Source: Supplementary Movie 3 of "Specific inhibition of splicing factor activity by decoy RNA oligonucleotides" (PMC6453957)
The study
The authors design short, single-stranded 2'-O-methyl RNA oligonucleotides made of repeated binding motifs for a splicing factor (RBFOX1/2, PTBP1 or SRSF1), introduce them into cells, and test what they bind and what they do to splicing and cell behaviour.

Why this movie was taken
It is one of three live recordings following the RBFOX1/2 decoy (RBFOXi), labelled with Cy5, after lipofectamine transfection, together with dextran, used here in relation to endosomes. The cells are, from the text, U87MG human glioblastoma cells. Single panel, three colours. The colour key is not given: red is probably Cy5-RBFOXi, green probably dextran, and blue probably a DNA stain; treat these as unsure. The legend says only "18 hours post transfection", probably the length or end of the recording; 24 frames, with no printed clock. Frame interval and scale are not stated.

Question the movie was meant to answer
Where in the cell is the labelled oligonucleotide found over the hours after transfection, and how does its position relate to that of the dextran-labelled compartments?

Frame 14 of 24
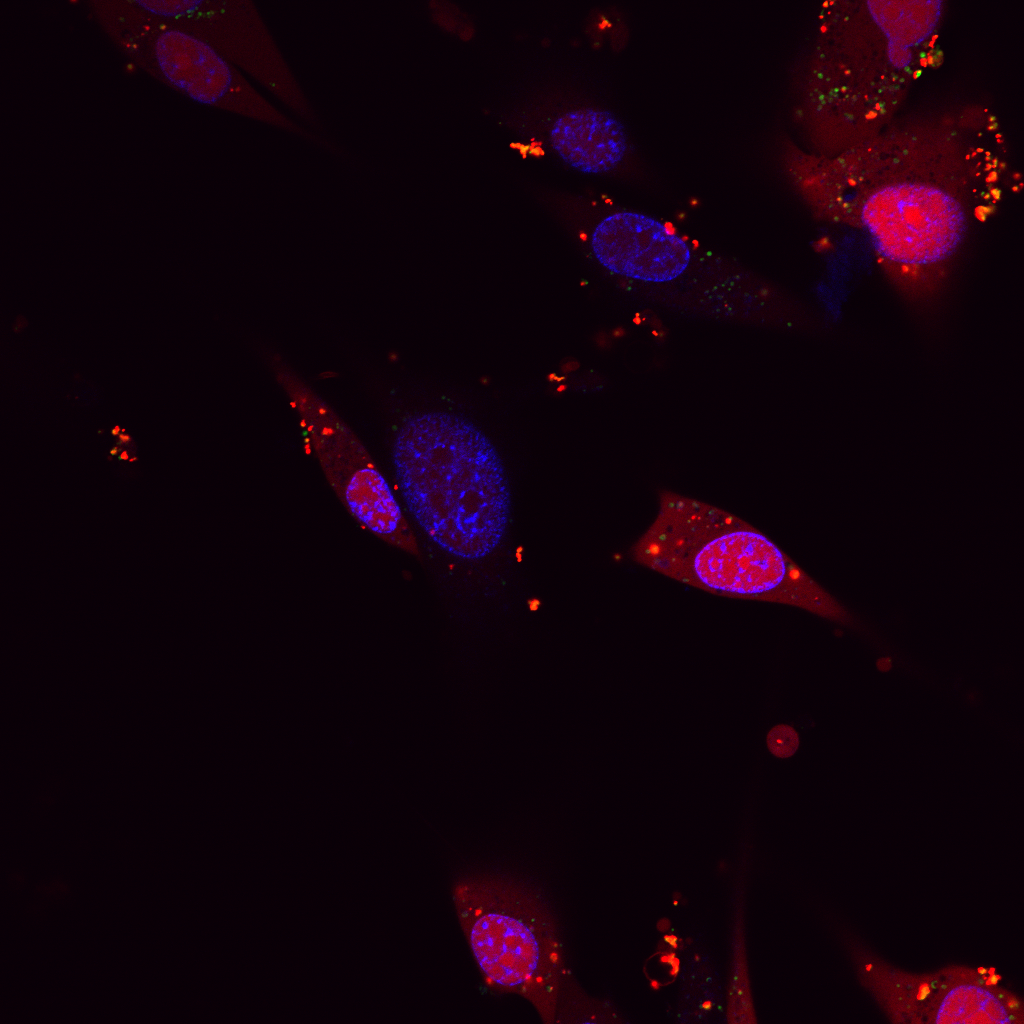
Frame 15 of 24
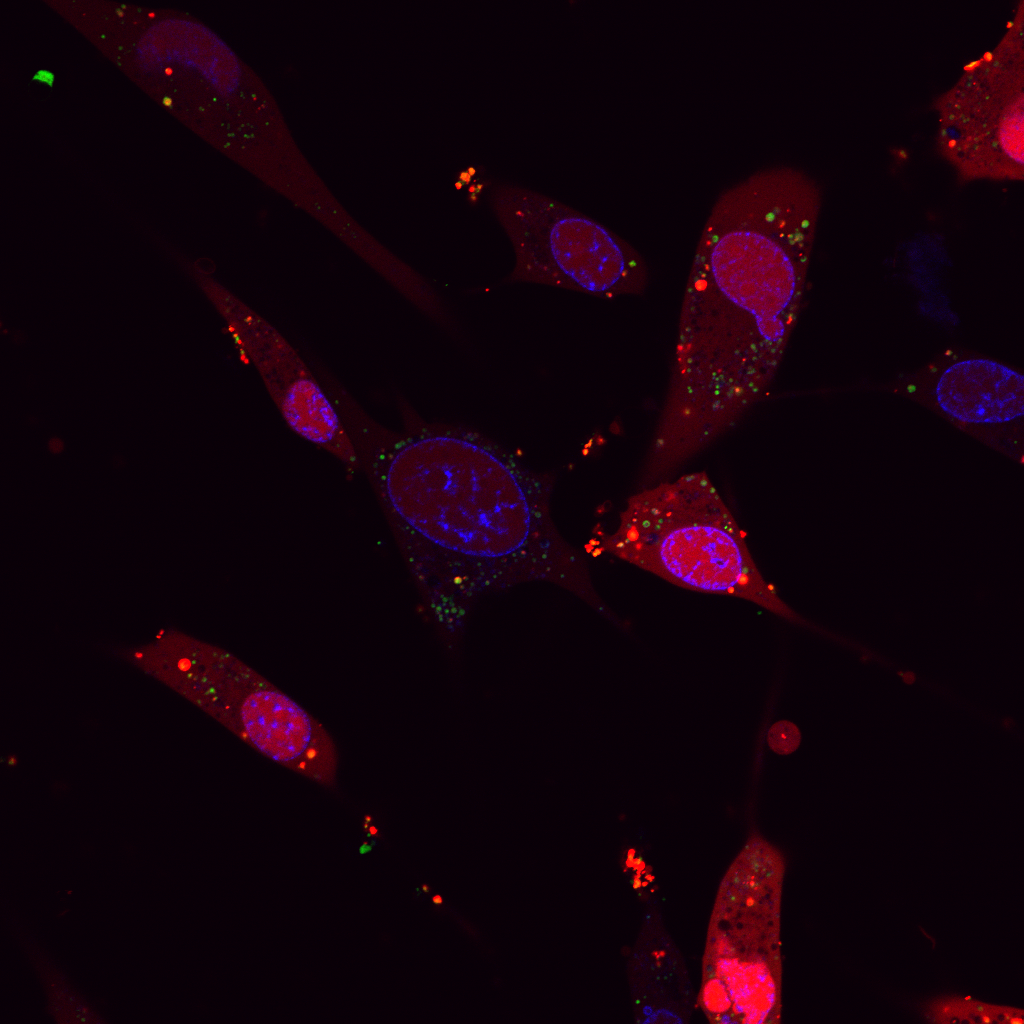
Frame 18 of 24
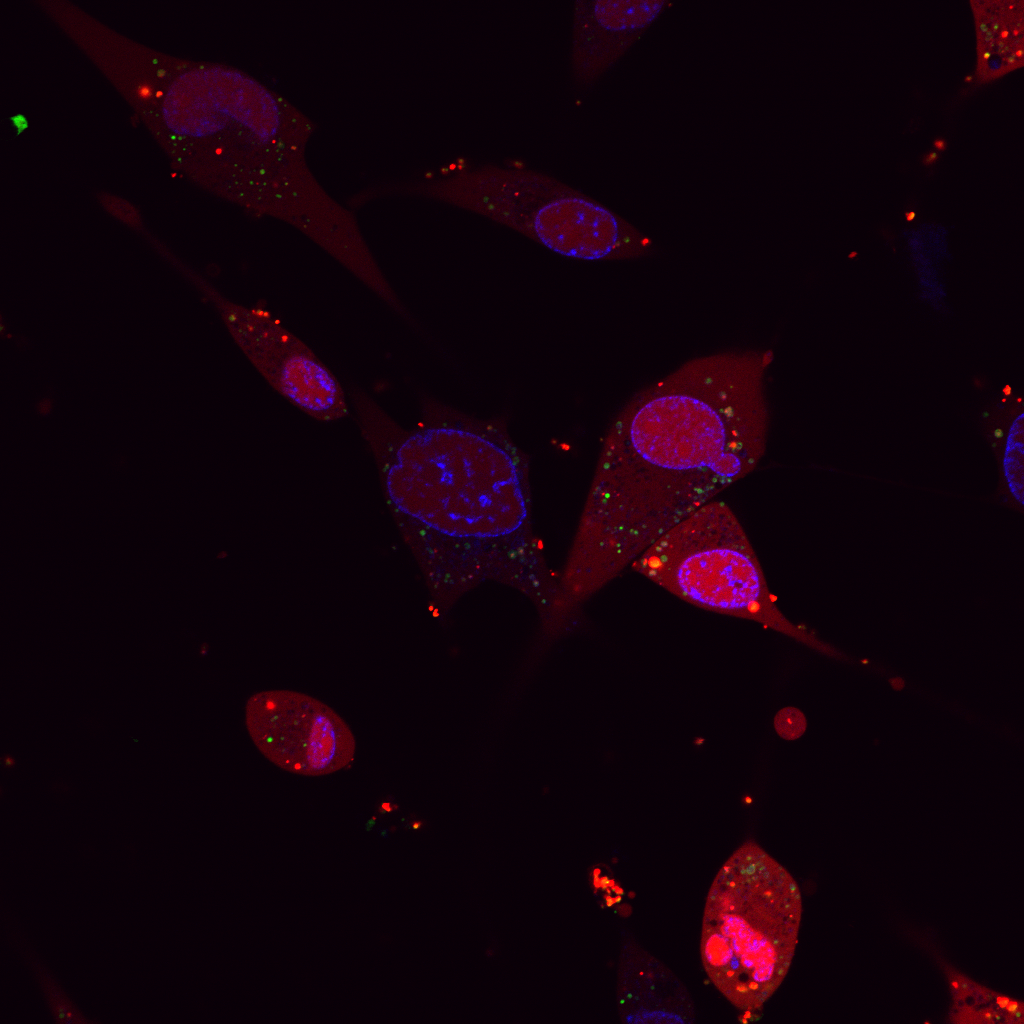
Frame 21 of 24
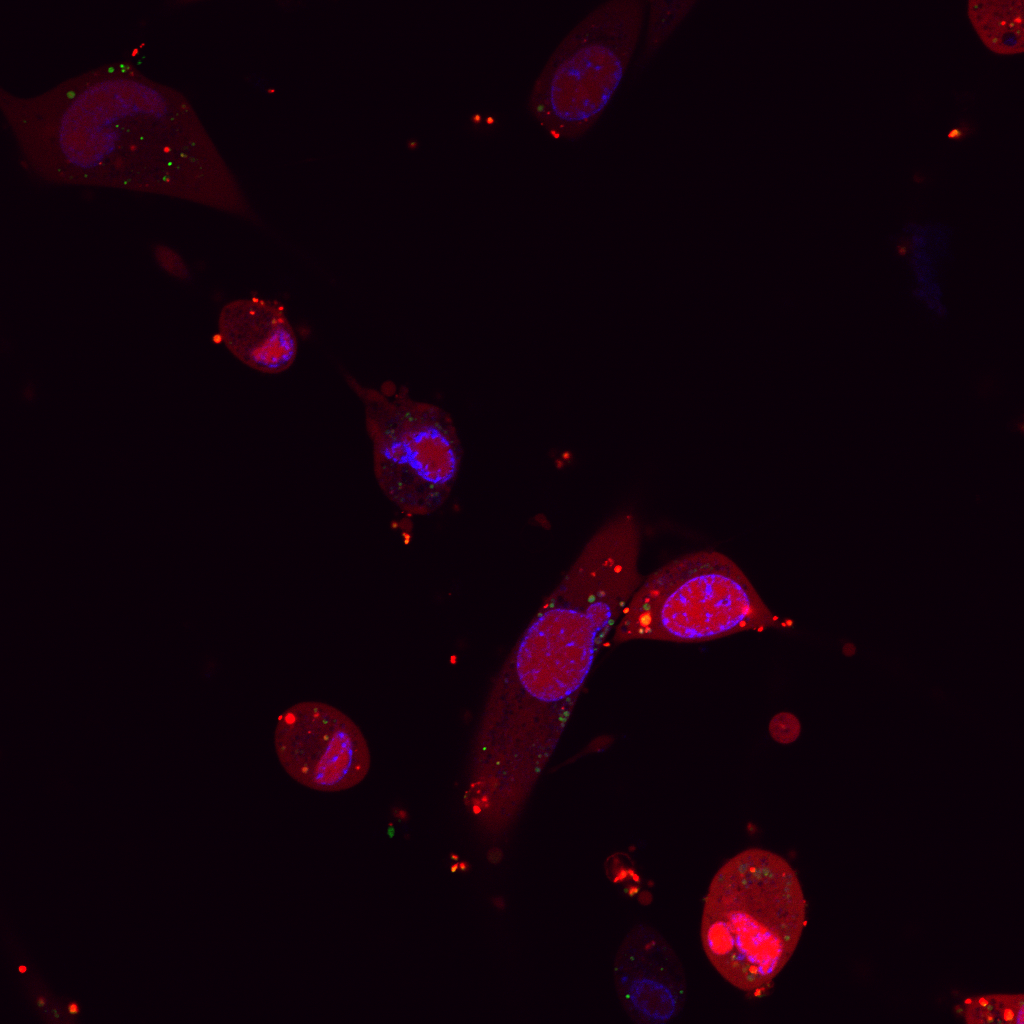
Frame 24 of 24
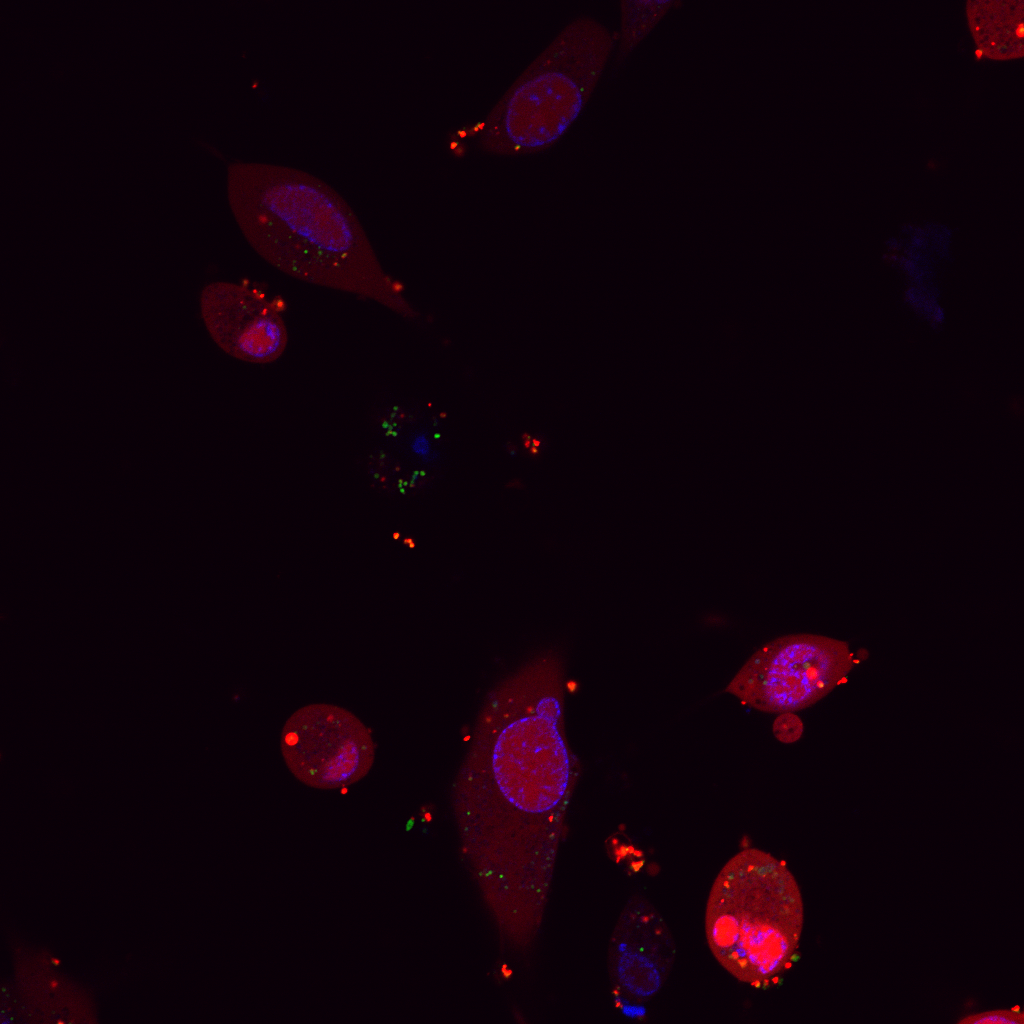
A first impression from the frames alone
Membrane failure separates two decoy pools: diffuse Cy5 vanishes while vesicular dextran stays and brightens. In the frames, diffuse Cy5 in cytoplasm and nucleus falls to background between frames 22 and 23. Dextran puncta remain scattered over the old cell area, with a few Cy5 spots, and the puncta look brighter than before. Nearby extracellular clumps do not change in the same way. I infer that most of the diffuse decoy was soluble or sat on carriers that also escaped, and that the vesicles outlast the plasma membrane. The brightening could be loss of acid quenching, if the dextran dye is pH-sensitive, which would make it a readout of how acidic those vesicles were. It could equally be settling into focus. An accidental lysis thus works as an unplanned permeabilisation assay inside the movie.

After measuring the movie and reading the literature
Dying cell empties but keeps its vesicles
Between two frames one shrunken, dying cell loses almost all of its spread-out oligonucleotide label and most of its visible DNA signal, while dextran spots and a few oligonucleotide spots stay where the cell was, as expected if a dead cell bursts.

What could not be tested comes first: there are no z-planes, no membrane-impermeant dye and no free-Cy5 control, so membrane failure is inferred.

What is seen is clear. The cell with the largest nucleus is dying by frame 19: it retracts, rounds, blebs and condenses its nucleus. Between frames 22 and 23 its diffuse Cy5 goes. Red excess drops from 412,915 to 30,363 and the former nuclear patch reaches background. A ghost with the cell's outline remains: dextran puncta, a few Cy5 spots, and faint granular red around a dark nuclear space. Two other rounded cells in the same field are unchanged, so neither focus slip nor bleaching explains it.

One measurement counts against a clean permeabilisation reading. Some 86-89% of the DNA signal leaves the plane too. Stained chromatin should survive gentle permeabilisation, so the nucleus was probably expelled, dispersed or lifted, and part of the Cy5 may have gone with it.

The event repeats once. In Movie 2, frames 9-10, one rounded cell loses diffuse Cy5 and diffuse dextran together and leaves a lasting cluster of puncta, possibly across that movie's focus gap. That makes 2 vesicle ghosts in 3 movies. Rounded cells that keep their Cy5 are commoner: three in the main movie and about eight in Movie 2.

The puncta do look brighter as a population (median peak 19.8 to 60.0), but vesicles cannot be matched one to one. Total dextran signal was 23,000-38,000 in the flat cell, 8,000-14,000 when rounded and 24,000-33,000 in the ghost, as expected if vesicles settle back into focus. Single peaks, however, exceed those of the flat cell (60-79 against 34-57), so clustering or some true brightening is also needed. The dye is Alexa 488, largely pH-insensitive, which makes a readout of acidity unlikely.

A minority of dextran puncta carry Cy5 beyond chance: 5/19 and 10/18 here, 9/23 to 12/25 in Movie 2, weaker at stricter cuts and not significant in one Movie 2 frame. The living flat cell overlaps similarly. The paper's "no evidence of co-localization" looks too strong, but lysis adds little.

The source text passages and Supplementary Figs. 1A, 2 and 3 do not report the event. The nearest paper opened, PMC8720079, already shows soluble dextran lost at secondary necrosis. What is left is a new example with a decoy oligonucleotide in two cells.

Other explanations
1. The cell body or nucleus detached or left the plane and left an adherent vesicle footprint, about 20%. For: DNA signal also goes; the dextran pattern rearranges. Against: puncta cover the whole outline around a dark nuclear space, with faint blue haze and granular red still there, and Movie 2 has a lasting ghost. Rupture and nuclear expulsion could both be true.
2. Stage focus shift or display change, under 5%. Against: two other dead cells constant; nearby clump does not brighten at frame 23. In Movie 2 a focus gap at the event is possible.
3. Photobleaching, under 1%: neighbours keep Cy5 and blue is lost too.
4. Loss of acid quenching as the main cause of brightening, about 10%. Alexa 488 and total green speak against it; higher single peaks speak weakly for it.
5. Soluble and vesicular Cy5 pools: both present, inferred. Cy5 spots lie within 2.5 px of 5/19 (frame 23) and 10/18 (frame 24) dextran puncta, random jitter giving 1.1 and 1.5 (p=0.004, 0.0005). At the strictest cut it is 3/19 and 3/18 (p=0.005, 0.02). Movie 2 ghost: 9/23 to 12/25 (p=0.0005), but at stricter cuts frame 10 is not significant (3/23 p=0.13; 2/23 p=0.24) while frames 11-13 are. These are repeated frames of 2 ghosts, not independent cells. The flat living cell already gives 9/46 to 18/51 (control 1.4-2.5), so lysis reveals nothing hidden. Overlap is at light-microscope resolution and does not prove Cy5 inside the vesicle.

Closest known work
Nearest opened: PMC8720079 (passages). In secondary necrosis of L929 cells, preloaded FITC-dextran is significantly lost only once cells stain with SYTOX Blue. Same: late membrane failure empties soluble macromolecules. Differs: flow cytometry, no oligonucleotide, no vesicles followed. Left as new: only that the same is seen for a lipofected Cy5 decoy in 2 glioblastoma cells, with dextran vesicles left behind.
PMC7933600 (opened, passages): live imaging of lipofected heteroduplex oligos; endosomal release, nuclear and lysosomal pools. Same: soluble and vesicular pools coexist. Differs: no lysis.
PMC4344505 (opened, passages): small molecules release oligo and dextran from endosomes. Differs: the endosome opens, not the plasma membrane.
PMC12418099 (abstract only): digitonin removes cytosolic protein and preserves organelles; the deliberate form of this "assay".
PMC10657445 (opened but my terms mostly missed) and PMC10987646 (abstract only): NINJ1-driven rupture; no oligonucleotide.

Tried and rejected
Matching vesicles across frames 22-23: failed, correlation 0.38. Global focus or gain shift: rejected, constant dead cells. Pure refocusing as the whole cause of brightening: weakened, because peaks exceed the flat cell. pH dequenching: disfavoured, not excluded. Decoy-specific loss: rejected for the Movie 2 cell, which loses diffuse dextran; in the main movie only Hoechst loss speaks to it. Bleed-through as source of red at dextran spots: unlikely, isolated green objects are nearly red-free and red does not track green in the main ghost (rank r 0.1-0.2), though r is 0.42 in Movie 2. Lysis as a uniquely revealing colocalisation test: rejected, the living cell overlaps similarly. A general rule for dying cells: rejected, most rounded cells stay filled. Movie 1 as a clean repeat: rejected.

